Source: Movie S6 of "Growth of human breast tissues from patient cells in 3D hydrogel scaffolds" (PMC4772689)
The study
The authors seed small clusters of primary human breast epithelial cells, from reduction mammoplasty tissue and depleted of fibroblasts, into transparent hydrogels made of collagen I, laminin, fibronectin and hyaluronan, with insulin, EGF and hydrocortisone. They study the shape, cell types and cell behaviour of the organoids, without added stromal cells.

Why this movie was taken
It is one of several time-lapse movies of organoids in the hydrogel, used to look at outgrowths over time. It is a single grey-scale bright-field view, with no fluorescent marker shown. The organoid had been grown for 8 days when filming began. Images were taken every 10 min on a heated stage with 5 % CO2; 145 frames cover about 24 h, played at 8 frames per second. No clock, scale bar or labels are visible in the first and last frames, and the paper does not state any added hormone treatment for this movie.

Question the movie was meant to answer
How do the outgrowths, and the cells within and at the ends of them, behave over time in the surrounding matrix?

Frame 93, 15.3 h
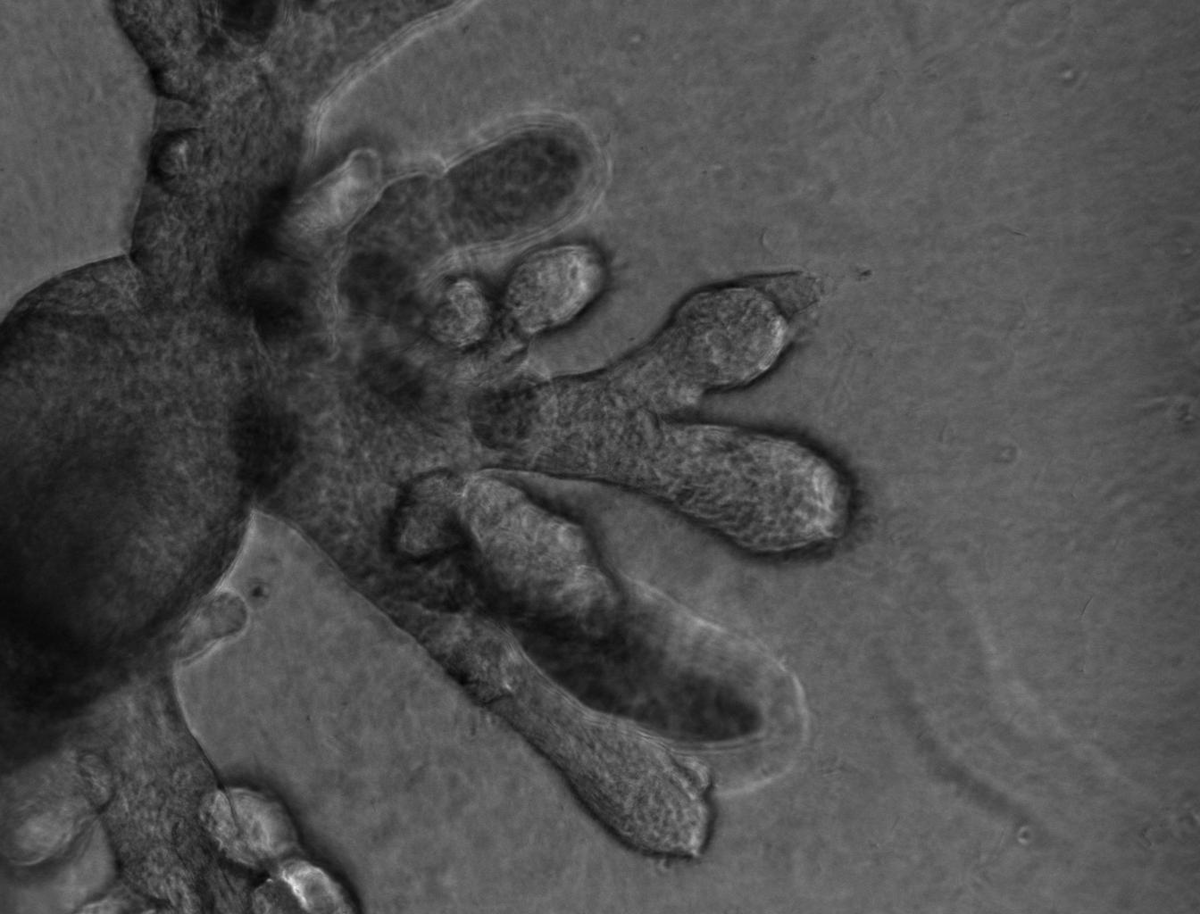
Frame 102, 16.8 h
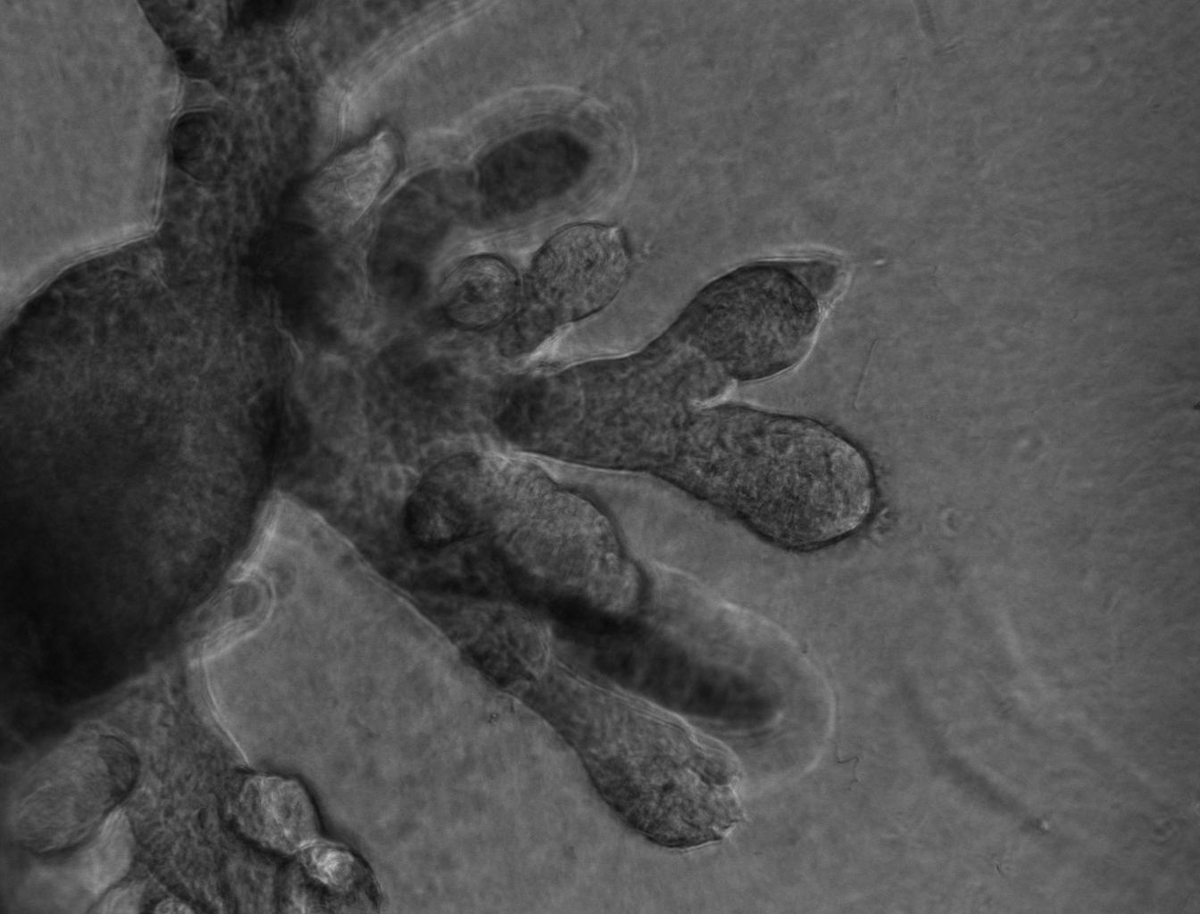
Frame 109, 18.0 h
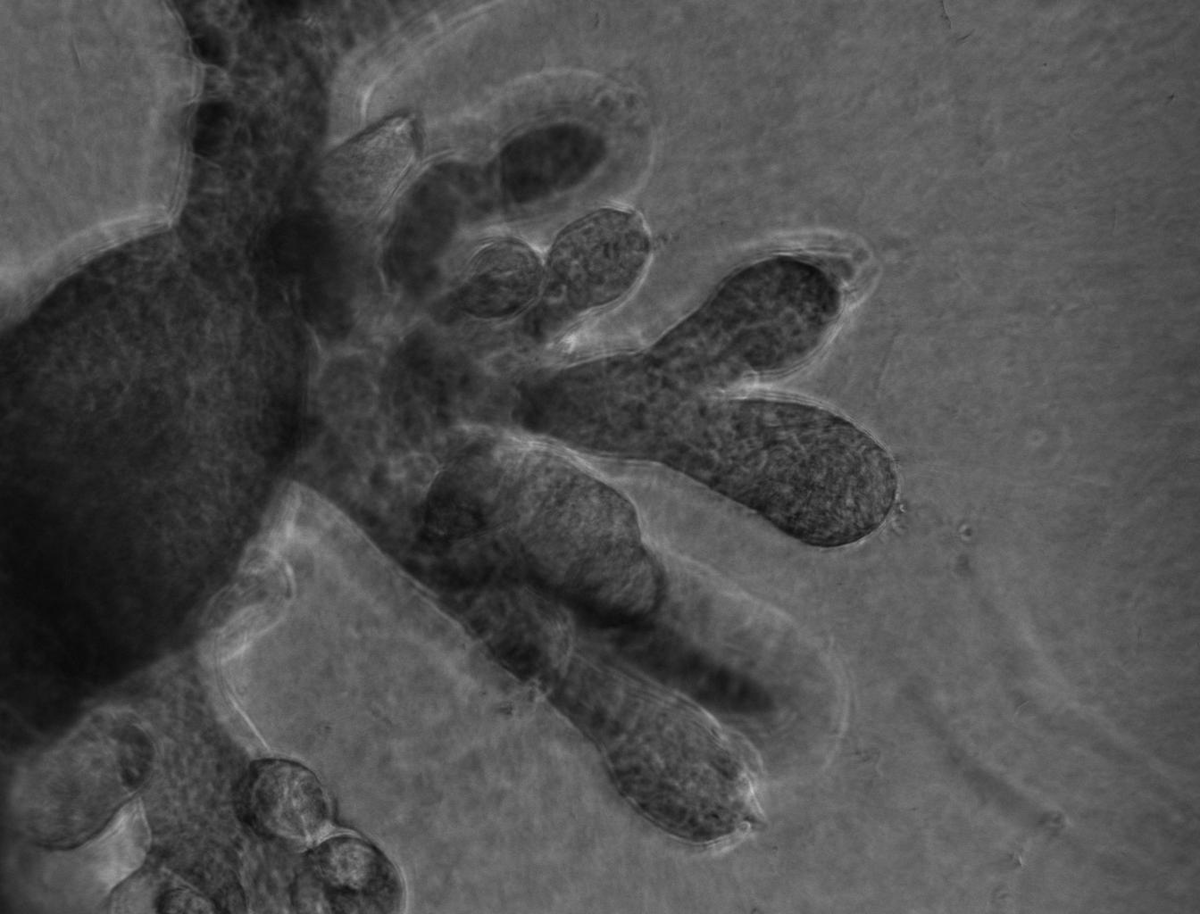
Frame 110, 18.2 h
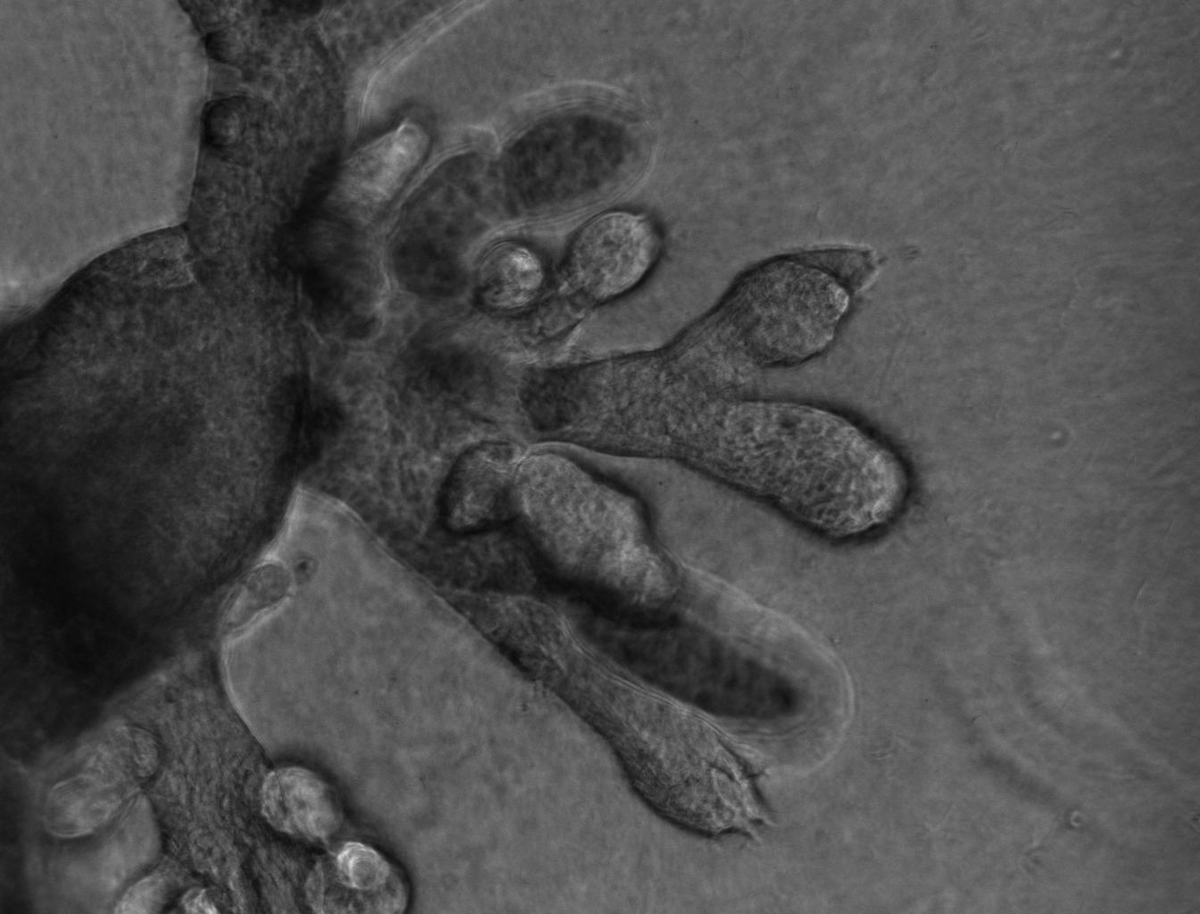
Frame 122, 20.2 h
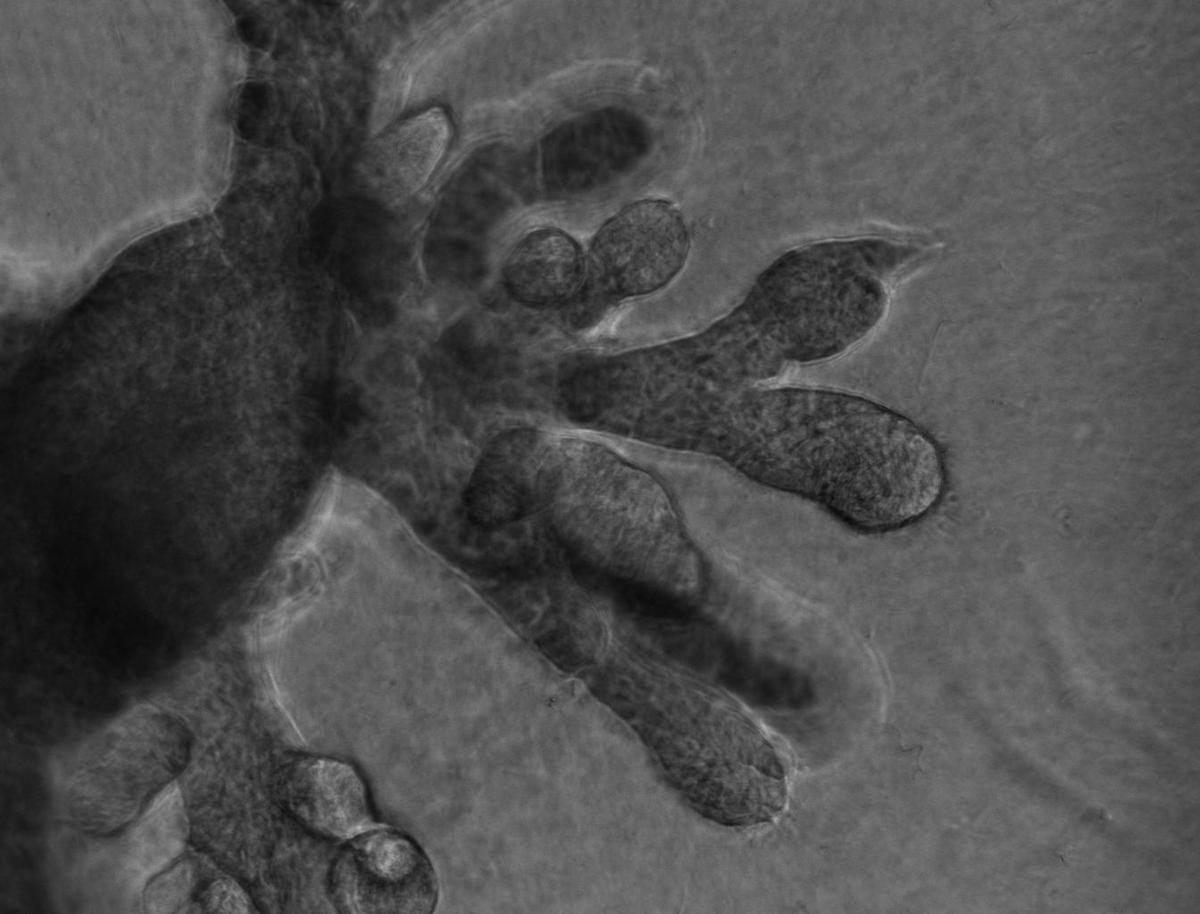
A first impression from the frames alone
Cells stream along opposite flanks of buds that do not lengthen. Seen in frames and measured in earlier notes: opposite flanks slip by roughly 5–10 % of bud width per hour at the peak around 18–20 h, and the middle finger's slip is opposite in sense to its neighbours'. Focus or stage drift should not give opposite senses in adjacent buds. Established: collective back-and-forth movement and rotation occur in other human mammary organoids (PMC10903482), so the novelty is moderate. Inference: motility is decoupled from invasion, perhaps because the matrix or basement membrane limits tip advance.

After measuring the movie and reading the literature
Neighbouring breast buds churn in opposite directions
In one lab-grown human breast organoid, the cell texture on the two sides of four neighbouring buds slid past each other for about 3.5 hours, one bud opposite to the other three, while the buds lengthened only slightly; the paper already describes collective rotation in this movie.

The first limit is that no cell was tracked. The movie is bright-field in one plane, so what can be seen is cell texture sliding, in four buds of one organoid.

It does slide. In frames 110-131 (18 to 22 h) all four buds show different axial motion on opposite flanks. In the two fork buds and the lowest finger the upper flank moves toward the tip relative to the lower one; in the middle finger, between them, the sense is reversed. All four signs survive moving the measuring box, while the stalk shows nothing and the gel little. The rate peaks at 2.5-4.6% of bud width per hour, less than the 5-10% claimed. Earlier, in frames 93-109, only the lower fork bud and lowest finger are secure by this method; the middle finger depends on box placement. Block matching confirms neither of those two there. After frame 132 the pattern fades or reverses.

Focus is the main doubt. The movie sinks out of focus and is reset four times. Apparent shifts at the resets at frames 110 and 132 ran opposite to the slip in 7 of 8 bud-steps, as an artefact would, though the matches were very poor. Against this, slip does not follow focus loss frame by frame, it changes sign in the same bud, and the upper fork bud gives the same value in Movie S5, an adjacent field of the same organoid at another focal level. In Movie S4 the method recovers the direction of both flows the authors marked. I put independent collective cell motion at 78%.

The tips are not still: they gain roughly 10-20 px in 8 h by eye, similar to the summed flank slip. Decoupling of motility from invasion is therefore not supported. Matrix, basement membrane and cause are untested, as is whether the motion is rotation, swirl or streaming.

The authors already state that collective rotation occurs in this movie before elongation, and Fig. 4f shows the lower fork bud turning. Fig. 2e shows dispersed clones. They do not, in what I read, give speeds or opposite senses. The nearest work, PMC10903482, tracked nuclei in human mammary organoids and found rotation of either handedness, unsynchronised branches, and cells faster than tips. One bud of four turning the other way is what independent handedness would give.

Verdict: probably real slip, overstated in size and duration, and ordinary in kind. Labelled nuclei in 3D would settle its geometry.

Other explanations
1. Focus drift moving the optical section through tilted buds, as sole cause (about 17%). For: steady defocus; refocus shifts opposite to slip in 7 of 8 bud-steps at frames 110 and 132, poorly matched. Against: no link between slip and focus loss frame by frame; sign changes across similar sweeps; U repeats at another focal level, although both fields were refocused together.
2. Stage drift or rigid bending (about 5%). For: drift of 3 px/frame; small non-zero gel and late stalk signals. Against: drift subtracted; stalk null in 93-131.
3. Leader-cell-driven reorientation of L, the authors' reading (about 40% as a contributor in L only; compatible with the best explanation). For: text and Fig. 4f. Against: slip also in M, D and U. Not tested.
4. Back-and-forth axial streaming rather than rotation (about 30% as the type of motion). For: fade or reversal in M and D after frame 132; whole-duct streaming in S4. Against: in 110-131 flanks move oppositely in M, D and L.

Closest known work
PMC10903482 (opened, passages), nearest: human primary mammary organoids in collagen, tracked nuclei and optical flow. Alveoli rotate with no prevailing chirality (45% clockwise, 50% counterclockwise, n=20); branches move without synchrony; cells move faster than tips; reversal about every 108 min; E-cadherin and MMP inhibition tested. Same: independent senses and internal motion behind slow tips. Left as new: only a bright-field, one-organoid case in a defined hydrogel with counter-slip in touching buds, one of four opposite.
PMC8115695 (opened, passages): back-and-forth motion in branches and a collagen cage.
PMC4772689 (source, opened): collective rotation stated for this movie.
PMC10112963 and PMC10300433 (not opened; abstract openings only): migration in mammary bifurcation.

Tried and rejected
- Block matching by strips: same signs in 110-131, mostly not significant; does not confirm L or D in 93-109.
- Flow across single refocus steps: mostly opposite to slip, but matches too poor and search limits often hit.
- Matched-focus frames 7-19 apart: inconclusive; texture decorrelated.
- Box-shift test: L, D (both windows) and U, M (110-131) keep their sign; M in 93-109 does not hold.
- Early frames 1-35: U -5.5 px/h, M not significant, L weak, D not measured. Frames 36-92 too defocused to use.
- Scripts in checks stopped with errors; the missing parts were rerun in checks.

